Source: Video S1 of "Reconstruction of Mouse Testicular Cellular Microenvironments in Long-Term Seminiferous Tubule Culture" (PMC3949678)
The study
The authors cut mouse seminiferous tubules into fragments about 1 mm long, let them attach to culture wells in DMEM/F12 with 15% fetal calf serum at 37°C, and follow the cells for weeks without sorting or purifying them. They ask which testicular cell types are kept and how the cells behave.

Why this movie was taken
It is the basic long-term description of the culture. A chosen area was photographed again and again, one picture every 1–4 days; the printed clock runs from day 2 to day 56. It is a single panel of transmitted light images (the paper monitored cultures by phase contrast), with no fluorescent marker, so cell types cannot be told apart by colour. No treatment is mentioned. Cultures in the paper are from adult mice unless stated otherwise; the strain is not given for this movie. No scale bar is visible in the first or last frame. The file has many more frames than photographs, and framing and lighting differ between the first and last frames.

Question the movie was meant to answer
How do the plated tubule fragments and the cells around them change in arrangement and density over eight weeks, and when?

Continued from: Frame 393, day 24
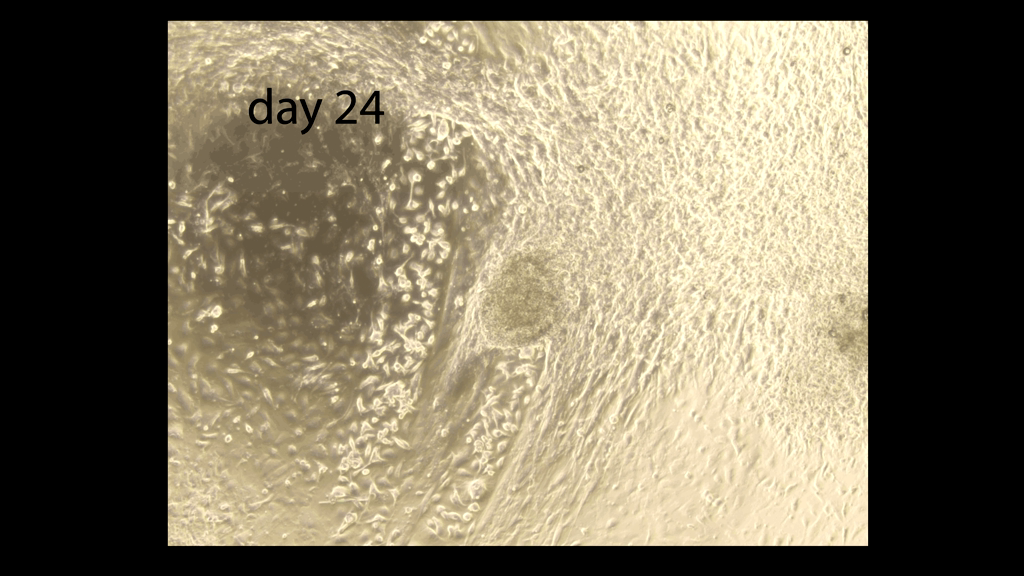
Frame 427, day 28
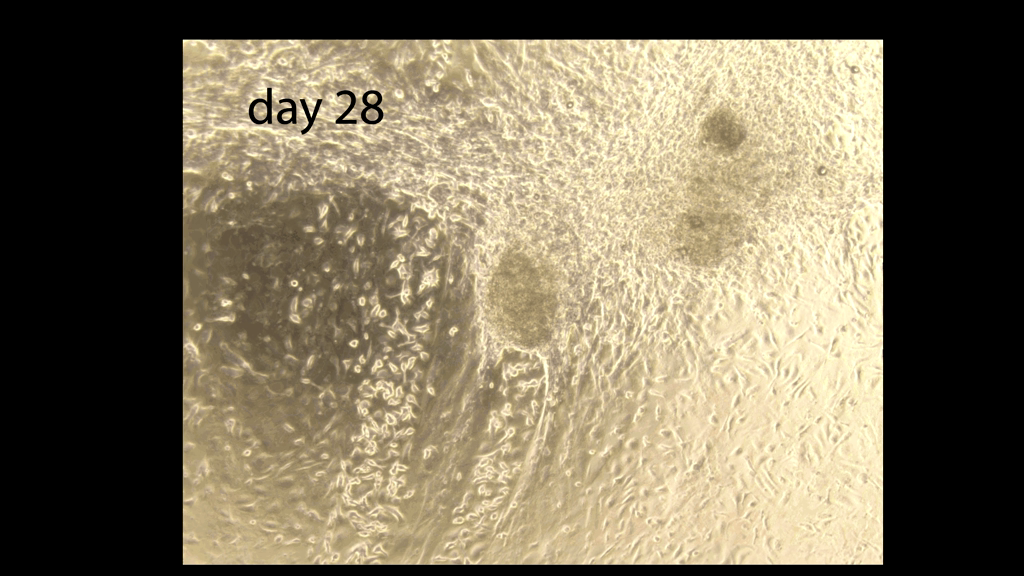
The dense somatic sheet is contracting toward the fragment and carrying tissue with it. The thick mass at its far edge on day 24 lies closer by day 26, now with a second, darker mass beside it, and by day 28 both are much nearer, roughly 60% of the first mass's original distance away. The two move together, and the floor behind them now holds mostly separate spindle-shaped cells. This strengthens the dragging idea from day 24: myoid-like actomyosin probably shortens the sheet as its outer attachments yield. The masses are probably neighbouring fragments or compacted cell aggregates. The spindle cells may be left behind, uncovered or newly migrating.

Across the fragment, the arching band has moved down over the upper torn side, covering floor where compact cells lay. A gap beside the fragment, sharp-edged at day 26, contains aligned cells by day 28, so local repair is quick. The fragment is now a narrower oval, suggesting renewed directional pull. Both lanes of compact cells persist, without clear net growth.

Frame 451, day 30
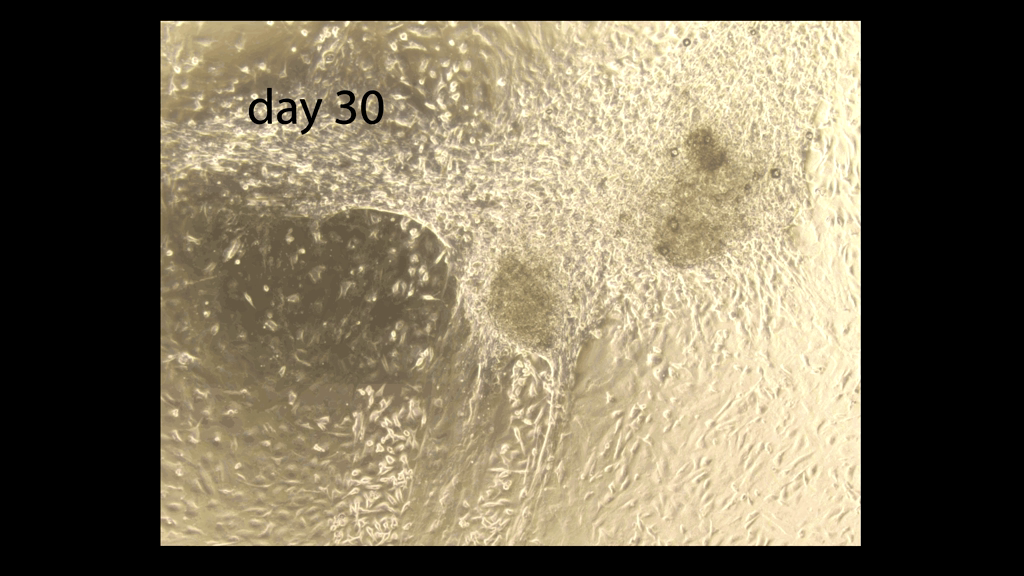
The somatic sheet is condensing into taut bridges around the fragment, still drawing the two masses in but more slowly. Both lie about 10% nearer the fragment than at day 28. They have also closed on each other, and the tissue between them has thickened into almost one body, as expected if contraction and cell–cell adhesion are compacting a shared aggregate. The sheet now ends beyond them in a scalloped edge, and below in an inward curve from the fragment's lower corner, where aligned cells have given way to sparse spindle cells. Retraction under myoid-like tension fits better than widespread death.

The arching band has narrowed: separate cells occupy a new opening above it, while a smooth, curved rim faces the torn side. Its day 28 spread was therefore not stable coverage. The fragment is angular again, with tethers from its lower corners.

Compact cells have largely left the upper part of the outer lane but persist lower down; migration, covering by the sheet or detachment could explain this.

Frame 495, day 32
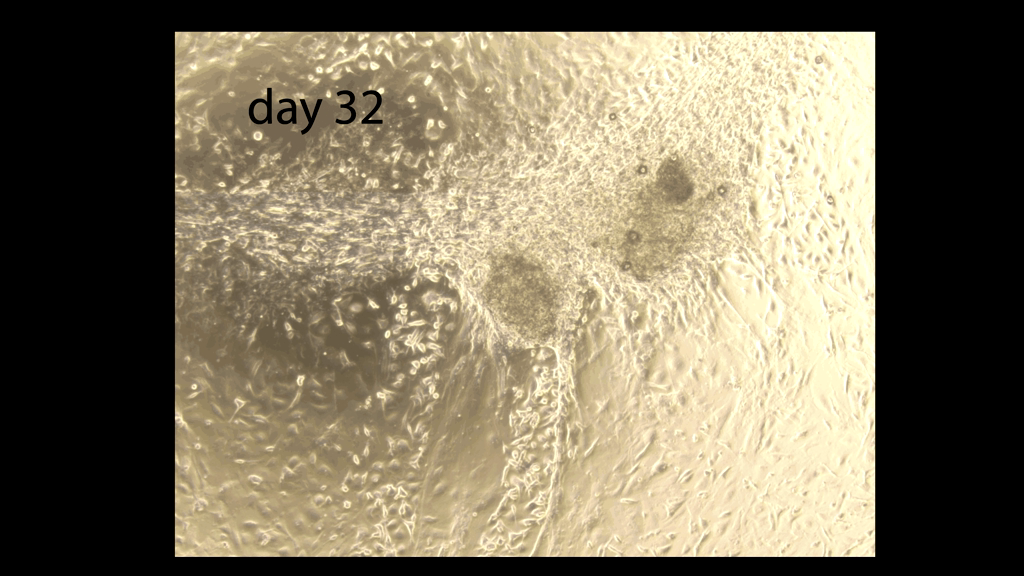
The contracting somatic sheet has sped up again, so the slowing I read at day 30 did not last. Both the darker mass and its partner are about 20–25% nearer the fragment within two days. Their shared body is more compact, and the darker mass has become a smooth oval, as expected if cell–cell adhesion and actomyosin tension round up the aggregate. The sheet's far edge has retracted with them, leaving spindle-shaped and branched cells with clear floor between them; these may be left behind, uncovered or newly arrived.

On the torn side, the arching band has straightened into a dense cable, now closer to the fragment's level. Tension shortening a curved tract between anchors would do this, and the opening above has widened as the band left it. The smooth rim has gone, and compact cells now line the fragment's flank, where few lay at day 30. Migration or exposure by the moving rim would explain their return within two days better than division alone.

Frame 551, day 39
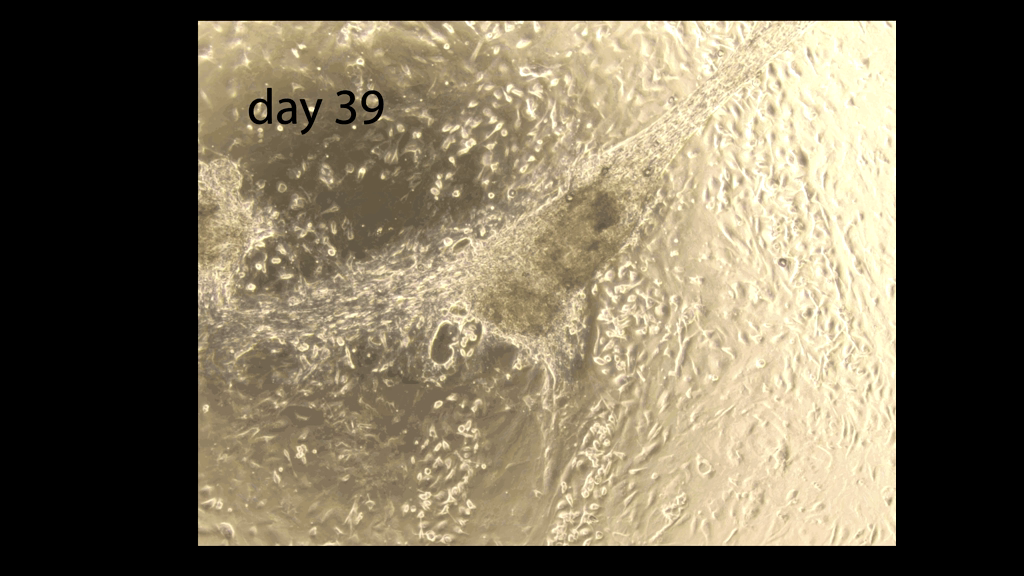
The fragment and the two dragged-in masses have become one elongated body under tension. The darker mass drew steadily nearer, ending about a third closer to the fragment than at day 32. Fragment and masses were touching by day 37, and their boundary had nearly gone by day 39. Myoid-like contraction probably brought them together and cell–cell adhesion then merged them, although tight apposition without true fusion could look the same.

The fragment probably moved too. Between days 32 and 35 both lanes of compact cells below it shifted past it by about half its width while keeping roughly the same spacing, as expected if the cable pulls the fragment across its floor.

The broad sheet beyond the masses narrowed into a straight-edged strap. With the cable opposite, it holds the body between distant anchors. A large mass now lies on the cable, but the shifted framing may simply have revealed it.

The withdrawing sheet leaves separate, mostly spindle-shaped cells on both sides. Compact and branched cells occupy a pocket beside the body, absent at day 32 and growing since day 35; exposure, migration or division could supply them. Smooth-rimmed holes at the cable's junction enlarged after day 37, suggesting local tearing under load.

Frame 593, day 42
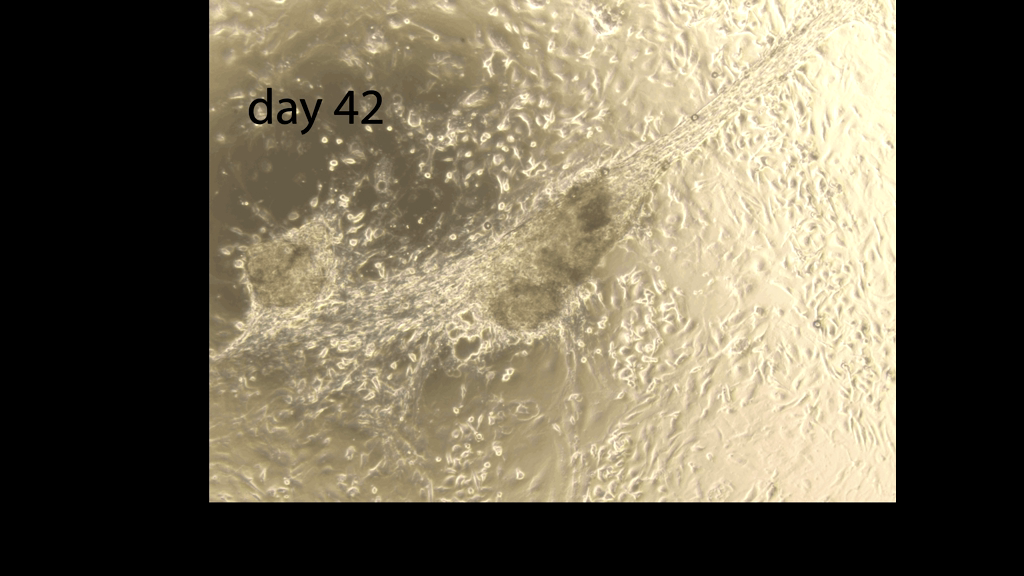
The contracting cable is now hauling in the mass on its far end. The gap between that mass and the central body has shortened by roughly 30% since day 39, so framing alone does not explain its appearance there. The mass is a compact, angular body with inward-curving edges beside an anchor beyond it, as expected when cohesive tissue is pulled from two sides. Myoid-like actomyosin probably drives this, repeating the capture of the earlier masses. The opposite strap still holds.

I overstated the merger at day 39: a rounded lobe, probably the original fragment, is again distinct at the body's lower end, so adhesion has joined the tissues without fully blending them.

The largest hole at the cable's junction has shrunk, so the tearing was partly reversed by cell migration or shortening tissue. The thick tether below has thinned, suggesting local unloading. Compact cells in the pocket and lanes are less crowded, favouring dispersal or spreading over net growth.

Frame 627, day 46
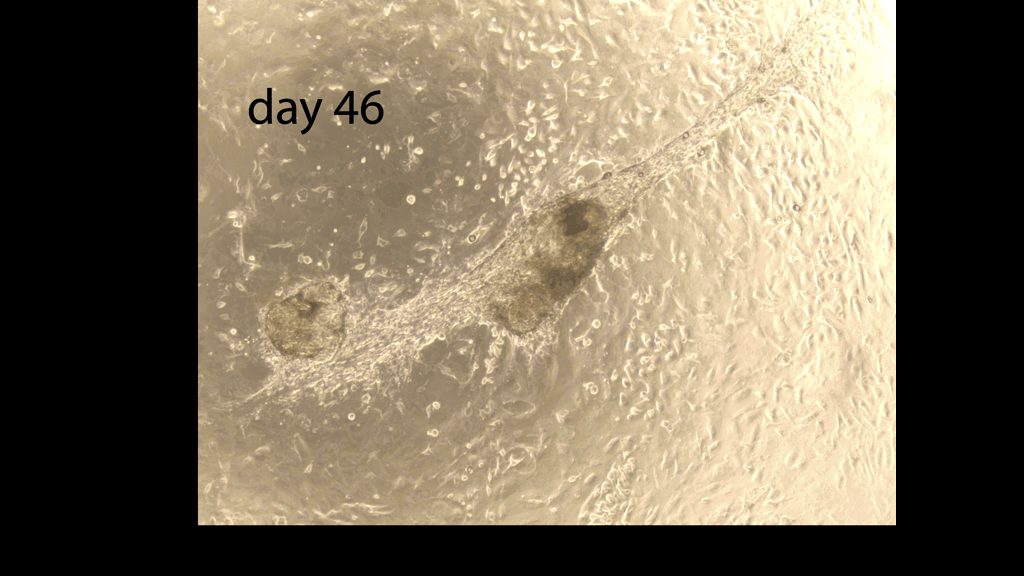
The cable is still contracting, but it is now rounding and realigning its captive mass more than hauling it in. The mass's gap to the original fragment closes by only about 10%, mostly by day 44, slower than the roughly 30% between days 39 and 42. Over the same two days the mass swings into line with the cable and changes from angular to nearly spherical, as expected if side attachments let go and cell–cell adhesion with cortical tension takes over.

The central body follows suit: by day 46 an oval upper lobe and a rounded lower lobe meet at a waist, further weakening the day 39 idea of full merger.

Cable and strap are narrower, the tether below the fragment is no longer evident, and smooth-rimmed openings flank the junctions, suggesting load concentrated into fewer tissue tracts. Cells below the cable have thinned out, perhaps drawn in or detached. Pocket cells bordered by a curved rim at day 44 lie scattered by day 46, favouring movement over colony growth, while one dense cluster persists in a lane below.

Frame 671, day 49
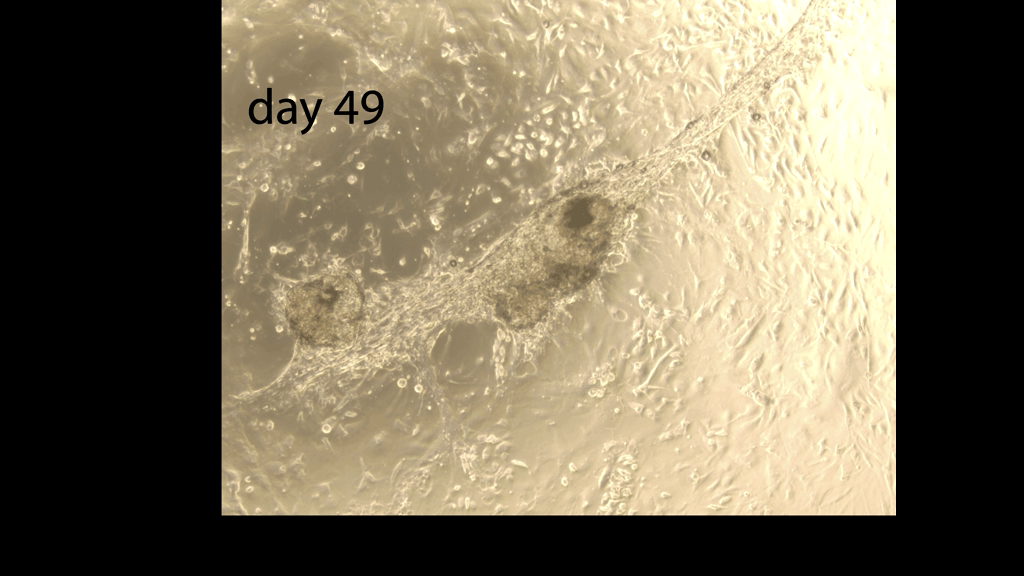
The tissue bridge keeps contracting, but slowly, and its load is settling onto fewer, sharper edges. The captive mass is again only about 10% nearer the original fragment, over three days. A smooth, inward-curving margin now spans from its underside to the far anchor, where day 46 showed a diffuse fringe, so the mass is still held from both sides and its release was at most partial. The opposite strap is narrower and clean-edged, as expected if myoid-like contraction bundles its cells or its weaker edges detach.

At the junctions, repair and tearing coexist. The opening above the body has closed, while those below have become one larger, smooth-rimmed hole, nearly free of the branched cells seen there before. A thin, cell-lined strand now runs down from the cable, perhaps a renewed tether.

The waist between the lobes is shallower, so their separation fluctuates. Compact cells beside the fragment have given way to smoother floor and more elongated cells, favouring spreading or dispersal. Clusters above the body and in the lower lane persist without clear growth.

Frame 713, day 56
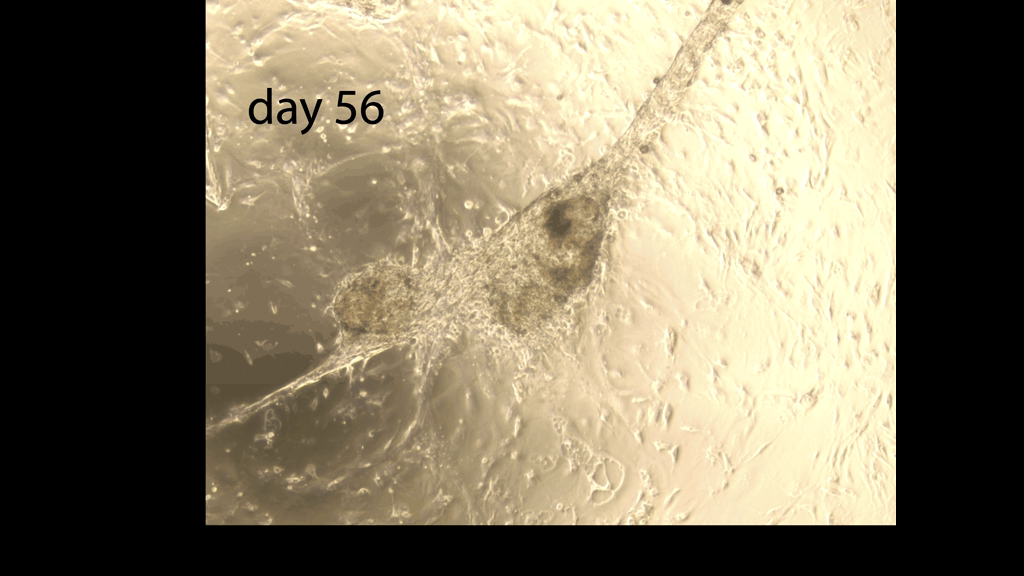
The contracting bridge keeps drawing the captive mass toward the central body, at much the same pace as between days 46 and 49. Centre to centre, the mass is about a quarter nearer the original fragment, rather more than half of that by day 53 and the rest in the next three days. It has not reached the body: a bridge of tissue about one mass-diameter long still separates them. Its distal margin has gathered into a straight, taut cord and the opposite strap into a compact ribbon, as expected when myoid-like actomyosin bundles cells between lasting anchors.

My day 49 view of load settling onto fewer edges was incomplete. By day 56 cell strands rise and descend from the junction, and lines fan into the sheet below, where the smooth-rimmed hole is gone. New cross-axis attachments and cell migration probably produced both.

The compact cluster above the body thins by day 53 and is gone by day 56, without forming a colony; spreading, covering or detachment could explain this.

Over eight weeks, attached cells first spread across the floor, then the sheet retracted and pulled separate aggregates together. Viability and germ-cell content remain unknown.

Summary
Cutting opens the sperm-producing tube and leaves its somatic and germ cells in serum without blood supply. At day 2 the two-lobed fragment is surrounded by loose round cells, probably germ cells losing Sertoli support. By day 4 it has shortened into an oval, and attached, elongated cells, probably myoid or fibroblast-like, are spreading. They form a nearly continuous aligned sheet by days 8–9, already pulling on the fragment at several anchors.

From days 10–14 the sheet splits into tracts and tears on one side. Until about day 24 it alternates between tension and local repair, while separate compact cells occupy the gaps. From days 24–32 the sheet retracts toward the fragment, drawing in two masses that touch it by day 37; the fragment probably shifts too, since the lanes below slide past it. From days 39–56 a third mass approaches along a cable, fast until day 42, then steadily, ending about one diameter from the central body. By day 56 narrow cords suspend a chain of aggregates, linked by a tissue bridge, above sparser cells. Actomyosin contraction with cell–cell adhesion is the likely engine, though neither was measured.

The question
The movie answers this partly. It clearly shows the changing arrangement: a compact fragment and loose cells (day 2), an aligned sheet (day 9), dense sheet beside an open field (day 18), condensation (day 32) and corded aggregates (day 56). Attached-cell coverage rises steeply to about day 9, then becomes patchy, and falls around the fragment after about day 24 as the sheet withdraws. Round cells fluctuate early, without sustained colony growth; visible compact cells in the two lanes above the fragment roughly double between days 10 and 14. True density is less certain: there is one field, kept centred on the fragment, with shifting focus and lighting, and cells stack within aggregates. Intervals reach four days, so division, migration, death and detachment cannot be separated. Cell identity and viability remain unknown.

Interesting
1. The retracting sheet gathers separate aggregates (days 24–56). The approach is clear; myoid-driven contraction is moderately likely, since mouse peritubular cells contract in tubules (PMC7840184). Cords are not unique to this field: a cord also forms by days 28–35 in the study's Video S7, and one roughly halves its width within 29 h in Video S8, but the remnant in Video S3 ends as an isolated cluster. It may echo the re-aggregation that rebuilds tubule-like structures from neonatal cells in 3-D culture (PMC5708723). Stain for smooth muscle actin, cut a cord by laser for recoil, and add then wash out blebbistatin.

2. Compact and branched cells occupy lanes for weeks, then scatter without forming colonies. I am confident they are partly attached, but not of their identity: macrophages, Leydig cells or germ cells are possible. Image hourly, then stain for F4/80, 3β-HSD and GFRA1, with EdU to detect division.

3. The upper part of the central body keeps a dark core that can be followed back to the darker mass drawn in from day 26. From about day 42 paler zones separate this core from dark patches along the body's edge. This could mean a cavity, tubule-like reorganisation, or dying or pigmented cells; confidence is low, since thickness and lighting also alter contrast. Section it and stain for laminin, SOX9 and cleaved caspase-3.

